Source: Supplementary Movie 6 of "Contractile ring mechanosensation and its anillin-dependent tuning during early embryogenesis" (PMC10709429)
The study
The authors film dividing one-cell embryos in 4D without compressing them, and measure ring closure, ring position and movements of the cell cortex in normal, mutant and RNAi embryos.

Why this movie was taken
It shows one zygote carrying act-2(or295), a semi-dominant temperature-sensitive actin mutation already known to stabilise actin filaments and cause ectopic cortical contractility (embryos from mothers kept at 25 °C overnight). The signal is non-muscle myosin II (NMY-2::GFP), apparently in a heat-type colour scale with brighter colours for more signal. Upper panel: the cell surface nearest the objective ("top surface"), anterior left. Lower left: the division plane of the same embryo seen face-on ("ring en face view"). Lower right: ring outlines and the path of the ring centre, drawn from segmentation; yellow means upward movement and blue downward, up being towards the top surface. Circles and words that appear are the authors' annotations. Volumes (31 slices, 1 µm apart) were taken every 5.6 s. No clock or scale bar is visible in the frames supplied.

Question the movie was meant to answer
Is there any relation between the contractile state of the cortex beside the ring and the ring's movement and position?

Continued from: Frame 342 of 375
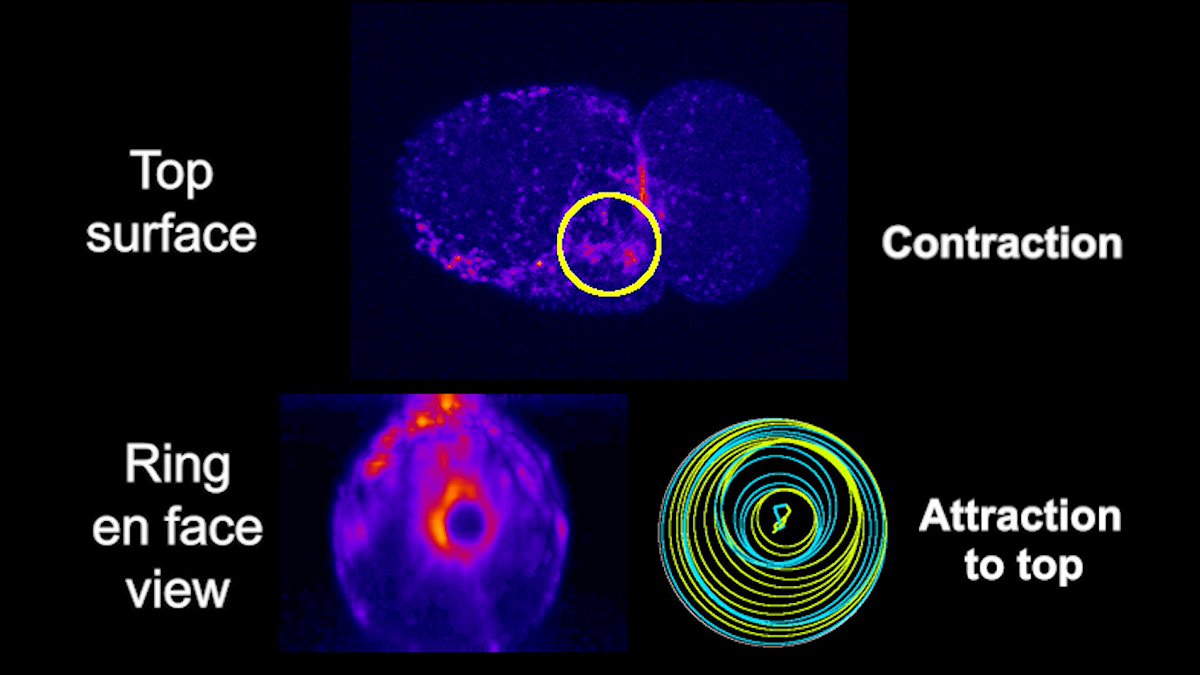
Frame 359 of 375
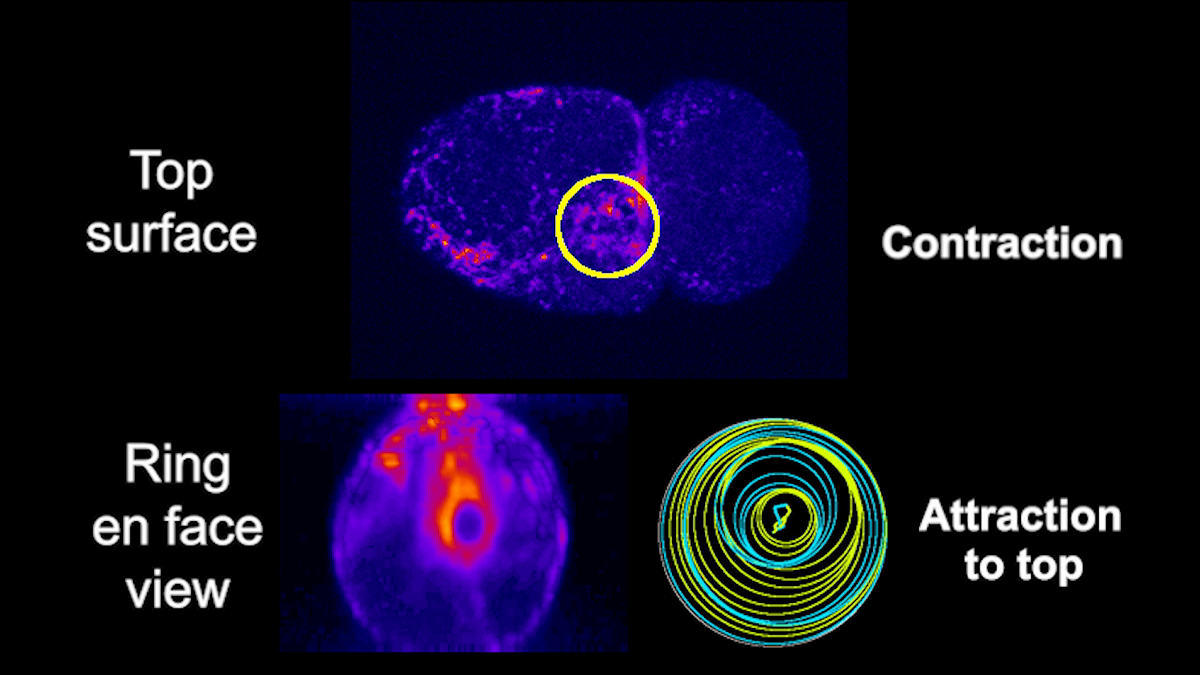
The fourth contraction strengthens beside the furrow while the ring nears closure. Only one new volume appears (about 6 s). Within the marked patch, NMY-2 brightens by about a tenth, from a loose network into more distinct clusters around small myosin-poor gaps, some reaching the furrow line, though no single compact focus has formed. The patch also lies further onto the top surface, and clusters on the adjacent outer rim, face-on, shift the same way. The cortex therefore still drifts around the circumference while myosin assembles locally.

The ring, now just over a fifth of its starting diameter, shrinks evenly from all sides in the drawn outline, and its centre does not rise measurably; face-on it does not rise either. The patch is stronger than before, yet the ring no longer moves towards it, so the authors' label of attraction describes the preceding steps better than this one. One volume is too little to say that the link has ended.

Face-on, NMY-2 now forms a bright strip from the ring's top and one flank towards the surface. It may be a tense link between ring and patch, or myosin left in the furrow walls behind the ring. The posterior cortex is again mostly quiet.

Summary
A thin actin cortex, pulled by NMY-2, is continuous with the closing ring, so tension beside the furrow can oppose local ingression. In this act-2(or295) zygote, NMY-2 flares outside the equator, chiefly in the anterior. Times come from 22 volumes, about 17 frames per 5.6 s volume.

At the start, the ring lines nearly the whole circumference. From about 11 to 28 s, a patch beside the furrow condenses into a focus while the deep side folds in and the ring's top is held. By 28-39 s the top ingresses and the focus breaks up. New contractions are marked from about 45 and 62 s, and the ring climbs again, clearly so at 56-67 s. The third condenses near 78 s and has relaxed by about 95 s, when the ring is about 35% of its starting diameter. A fourth contraction, from about 106 s, accompanies a second clear climb by 112 s, when the ring is at a quarter of its starting diameter. At the last volume (118 s) the ring is just over a fifth and closes evenly. Complete closure is not seen.

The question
The movie answers partly. It shows a relation, not its cause. When cortex beside the furrow contracts, the ring often moves towards that surface (frames 36-70, 172-206, 325-342); when the first patch relaxes, it moves away (frames 104-121). "Attraction" is mainly the deep side closing while the top is held, which fits contracting cortex resisting ingression. In the paper's single-embryo example of ring closure (Supplementary Movie 1), the ring goes off-centre once and then partly returns, so repeated reversals are unusual by comparison.

The match is imperfect. The drawn centre already dips at frame 87, when the first patch is brightest, and does not rise at frame 359, although the patch strengthens. The drawn outline and the face-on view also disagree about position: face-on, the ring hardly rises at frames 138-155, turns down by frame 223 while the third patch still condenses, and creeps up at frames 274-291 under the "repulsion" label. The outlines may include a correction not stated here. Unequal pull within the ring could contribute, and 5.6 s sampling cannot establish which comes first. This is one embryo with author-chosen patches; cutting the patch would test causality.

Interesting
1. The surface drifts around the circumference, anterior and posterior together, but its direction reverses: one way at frames 206-223, slowly back at 257-274, and the first way again at 325-359. Steady rotation is therefore unlikely. In uncompressed zygotes, flow from the ring's leading edge to its lagging edge is known (PMC12013513), and strong rotation appears mainly under compression (PMC6803361). The drift and reversals are fairly sure; the cause is open. Track speckles on all sides: opposite senses on the two flanks would indicate edge-to-edge flow, one sense would indicate rotation.

2. The posterior cortex turns quiet by frame 87, apart from brief flares beside the furrow (frames 121-138, 172-206, 308-325), although the same mutant actin should be present throughout. In normal zygotes the RhoA activator ECT-2 is depleted from the posterior cortex at anaphase (PMC9799973), which could limit where stable filaments become contractile. The quiet is clear; the cause is a guess. Image ECT-2, active RhoA and F-actin with and without PAR polarity.

3. NMY-2 forms a strip between the ring's top and the surface, and stays bright early in the third relaxation (frames 240-274, again at 359). It may transmit tension, or be myosin left in the furrow walls, so myosin amount may not report force. Low confidence. Compare recoil after laser cuts to strip and patch, and measure NMY-2 turnover by photobleaching.

